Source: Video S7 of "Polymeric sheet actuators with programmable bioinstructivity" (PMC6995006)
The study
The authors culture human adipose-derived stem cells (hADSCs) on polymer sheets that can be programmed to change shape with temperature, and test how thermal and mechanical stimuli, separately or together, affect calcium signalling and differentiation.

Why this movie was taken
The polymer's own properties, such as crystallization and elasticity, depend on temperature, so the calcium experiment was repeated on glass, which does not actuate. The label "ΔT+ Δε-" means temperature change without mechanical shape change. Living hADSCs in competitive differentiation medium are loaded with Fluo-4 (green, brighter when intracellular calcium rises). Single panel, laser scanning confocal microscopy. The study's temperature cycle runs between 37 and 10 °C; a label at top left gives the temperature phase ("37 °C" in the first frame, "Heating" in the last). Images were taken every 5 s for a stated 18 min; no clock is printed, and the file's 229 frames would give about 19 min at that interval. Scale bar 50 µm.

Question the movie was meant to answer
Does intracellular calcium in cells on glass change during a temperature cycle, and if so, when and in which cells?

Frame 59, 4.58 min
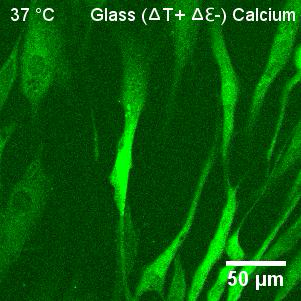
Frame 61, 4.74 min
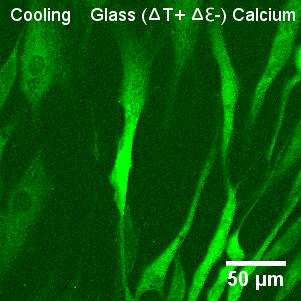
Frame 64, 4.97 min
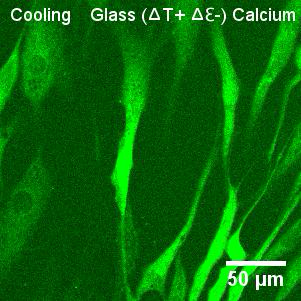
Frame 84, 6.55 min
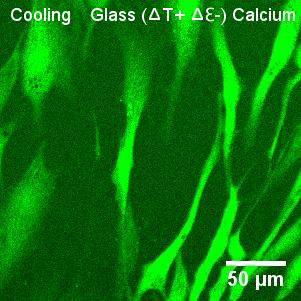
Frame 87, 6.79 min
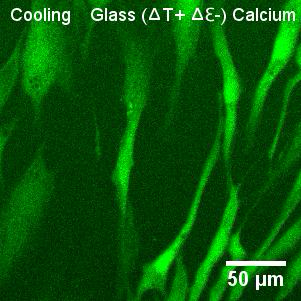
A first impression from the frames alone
Calcium is held for about eight minutes of cooling, then ends within about a minute on reaching 10 °C. The nuclear region fills when the cell fires at about 4.5 min. It still matches the body at 11.92 min, is slightly dimmer at 12.47 min, and is a clear dark band by 12.79-13.03 min. The comparison is within one cell, and the hazy bright views differ in the same way (filled at 11.84 and 12.16 min, banded at 12.87 min). Pumps are slower at 10 °C, so if slow pumping alone had sustained the signal, it should have decayed gradually and most slowly at the coldest point. A long hold with a quick ending fits continued release or entry that shuts off, perhaps when IP3 production or a channel falls below threshold. This argues against the notes' slow-pump explanation. The cell below it also cleared most of its rise within about 40 s during cooling. Saturation and focus steps near 12 min are the main weakness.

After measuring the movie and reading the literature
Calcium signal fades as chilling seems to end
One chilled stem cell loses most of a raised calcium signal within about 40 seconds, but refocusing overlaps the loss and movement in all three calcium movies suggests the dish was already warming, so this one cell is not good evidence that calcium shuts off in the cold.

The temperature at the cells was not recorded with the movie, the focus was moved during the key seconds, and no blocker was applied to this event. The cause therefore cannot be tested here.

The quick ending is in the pixels of one cell of four in S7. In the central spindle the nuclear signal, relative to its own cytoplasm, goes from 0.75 to 0.30 between frames 157 and 165, and frames of similar haze confirm a real difference (0.75, 0.60, 0.31 at frames 152, 159, 166). In-plane blur cannot imitate the filled state. The preceding 'hold' is weaker: from frame 64 to 85 the pixels are clipped, and afterwards the ratio slides from about 0.95 to 0.76. Measured to the cell's own 37 °C level, the fall takes 165 s and is half done by frame 158. The quick part carries it below rest.

The first reader argued that slow pumps should give a gradual decline and that none was seen. Cell A shows one: 125 s back to its own resting level during cooling, against 15 s after its spontaneous event at 37 °C. Cell B also falls during cooling, over 120 s. Cell D drops with C, but it was barely above its resting ratio beforehand, so I no longer count it as a second ending.

The label is doubtful too. In three of three calcium movies movement reverses near frame 160, and a single exponential then runs through the 'Heating' label at frame 178 without a break. The paper plots its actuating sheet as static at 10 °C and reversing only on heating. Labels change at identical frames in all three files, and the labelled cold period is 1.75 min, against a stated 22 min. Warming from about frame 160 is the simplest inference. In S6, two of two cells lose their raised nuclear signal over the same frames.

Several measurements go against this reading. The central cell starts to drop at frames 157-159, at or before the reversal. Three cells end below their 37 °C ratio, which points to an optical contribution. Cell D brightens again later in warming. Fig. 2D and S5G show steep falls before the plotted heating.

Gradual decay at 10 °C and a further fall on reheating are already plotted for glass (Fig. S5A). Cells held at 10 °C stay flat and low (Fig. S6B), but those were cells without active influx. What remains is a caution about the labels and one cell's quick fall. A thermometer at the cells with locked focus would decide it.

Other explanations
1. Axial focus or other optical change as main cause of the quick part. For: refocusing at f157-165; one-frame step f162-163; three cells end below their resting ratio; D drops without a prior raised ratio. Against: similar-haze frames differ (0.75 to 0.31); in-plane blur fails; A and B nuclei are dark while C's is still filled; C stays banded to the end. About 25%.

2. Release or entry that switches off near 10 °C (first reader). For: C falls f157-165 under the '10 °C' label; 2 of 2 S6 cells fall in the same period. Against: A and B reached or passed their resting level earlier; C was half way to its own baseline by f158; movement reverses at the same time in 3 of 3 movies; the published glass mean decays gradually at 10 °C (Fig. S5A). About 12%.

3. Independent endings of separate transients. For: four cells, different times. Against: S6 falls at the same time. About 10%.

4. Bleaching, saturation or display scaling alone. Under 3% for the fall; clipping does make the f64-85 plateau.

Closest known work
PMC6995006 (source, opened) is nearest: same cells and cycle, with gradual decay at 10 °C and a fall on reheating in mean traces. Left as new: only cell-by-cell ending times and the movement-reversal check on the labels.

PMC10716030 (opened, passages): mouse bone-marrow MSCs, fura-2, imaged every 5 s while cooled. Calcium raised at 13-23 °C and 11 °C; TRPM8 blocker reduces it at 14-16 and 18-19 °C; a rise at 10 and 12 °C remains without external calcium. Same: cooling-evoked rise in MSCs. Different: field average, no single-cell ending in the passages read.

PMC3337403 (opened, passages): rapid cooling releases stored calcium in skinned ferret heart muscle, probably not mainly by pump suppression. Different tissue and 3 °C; it argues against taking slow pumps for granted.

PMC4999807, PMC8533133 (search results only): spontaneous oscillations in adipose stem cells.

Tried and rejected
- In-plane blur as an imitation of the filled nucleus: rejected. Axial shift: could not be tested.
- Duplicates or splice: no duplicates; large steps coincide with brightness/refocus changes.
- A velocity change at the 'Heating' label: none beyond a smooth exponential in 3 of 3 movies.
- My earlier claim that C and D end a calcium rise together: withdrawn, because D was barely above its resting ratio.
- My earlier 220 s for A includes a fall below rest; 125 s is the figure to its own baseline.
- Drift scripts failed in checks (library argument) and were rewritten in a check. S5 frame-to-frame matching is weak at f157-164 (correlation 0.29-0.78), so the speck was checked by eye.
- B's late ratio is near or below zero and is used for timing only. C's clipped f59-86, and clipped frames of D, are not used.
- Searches gave no closer single-cell match.

